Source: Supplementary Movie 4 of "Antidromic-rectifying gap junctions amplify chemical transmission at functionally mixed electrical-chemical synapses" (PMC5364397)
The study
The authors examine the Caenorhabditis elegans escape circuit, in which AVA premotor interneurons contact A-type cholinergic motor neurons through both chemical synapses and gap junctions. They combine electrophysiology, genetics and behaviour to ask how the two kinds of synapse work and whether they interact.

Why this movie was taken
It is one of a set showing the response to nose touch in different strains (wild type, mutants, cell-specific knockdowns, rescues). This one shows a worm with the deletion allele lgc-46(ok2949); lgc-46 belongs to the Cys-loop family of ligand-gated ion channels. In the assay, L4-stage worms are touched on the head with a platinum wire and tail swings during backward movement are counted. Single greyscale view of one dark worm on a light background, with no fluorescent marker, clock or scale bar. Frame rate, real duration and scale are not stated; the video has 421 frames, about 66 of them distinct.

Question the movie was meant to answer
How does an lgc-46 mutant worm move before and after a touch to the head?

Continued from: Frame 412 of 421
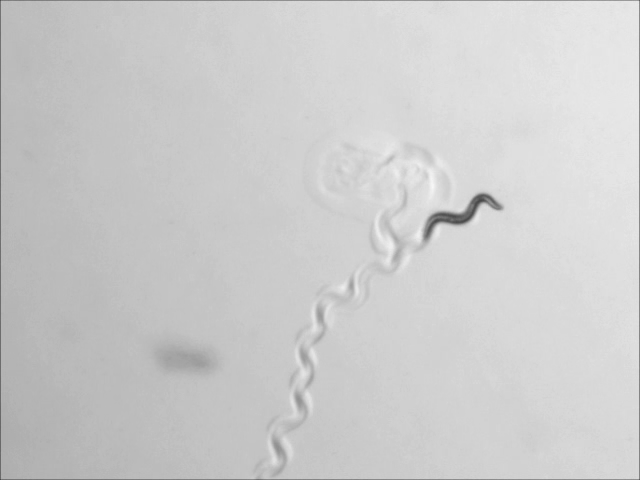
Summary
Head bends passed tailward drive C. elegans forward. In other work, AVB and B-type motor neurons support this crawling, while head touch recruits AVA and A-type neurons to reverse the wave. The lgc-46(ok2949) worm crawled forward from frames 62 to 152 at about a tenth of its length per ten frames, including one deep steering bend (by 112). Its bends stayed nearly fixed on the agar as it slid through them. The wire appeared by frame 142. Contact itself was not seen, but fresh dents around the nose and a displaced head place the touch between frames 152 and 162. By frame 172 the worm was backing, and the tail then made new bends to alternating sides (182, 194–212), which passed headward. It backed about 0.85 body length in all, stopping by frame 222–232 after a partial third swing, while the head hooked sharply. Forward crawling had returned by frame 262 and continued to frame 412 past the touched patch, first at the pre-touch pace and then, after frame 312, about 30% slower. AVA/A-type drive probably rose, persisted beyond the touch, then fell as AVB/B-type drive recovered.

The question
Before touch, this lgc-46 mutant crawls forward with a regular, well-propagated wave (62–152). After touch, it backs away (162–222) with two clear tail swings and a partial third, stops with a sharp head hook (232), then crawls forward again (262–412). Normal LGC-46 was thus not essential for starting, patterning or ending an escape. The reversal is short beside the companion movies: the wild-type worm backs about 2.4 body lengths with five or more swings, and the rescued ok2949 worm about 2.8 lengths with about eight. The ok2900 worm backs about 0.85 length with about two. Worms with lgc-46 knocked down in A-type neurons, or unc-17 in AVA, fall between, at about 1.2–1.3 lengths. This pattern suggests that LGC-46 helps sustain backing, probably in A-type neurons. In other work, losing LGC-46 prolongs acetylcholine release from motor neurons (PMC5102579), which would not obviously shorten a reversal, so a role in receiving AVA's input is one guess. Each comparison is one worm per strain, and behaviour cannot locate the synapse.

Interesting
First, the worm did not make an omega turn. It left on a path only about 30 degrees from its course just before touch (112–162 versus 312–412), or about 45 degrees judged by body axis, whereas the wild-type and rescued companion worms coil deeply after backing. In other work, short touch-evoked reversals usually end in shallow turns and long ones in omega turns (PMC3614513), so the short reversal may explain this. The terminal hook (232) deepened the first bend the tail had made in backing and probably redirected the worm. Comparing exit angle with reversal length across many mutant and wild-type worms would test it.

Second, the backing tail left its old groove and made its own alternating bends (182–212), suggesting that posterior motor circuits generate the wave rather than follow the track. I am fairly confident for the first swing; the third began where the tail met the groove. In other work, removing posterior A-type neurons moved wave initiation forward (PMC5780044). Backing on smooth agar, with DA9 and VA12 imaged, would test this.

Third, the mutant did not speed up after the escape (10% of body length per ten frames before touch, 10% just after, then about 7%), while the wild-type companion worm roughly doubled its advance (9% to 17%) and the rescued worm also sped up. In other work, a tap raises forward speed for about three minutes and this needs FLP-18 (PMC8932558). The mutant may be less aroused, or its touch may have been weaker; I am unsure. Speed before and after a calibrated touch, in many worms of each strain, would tell.

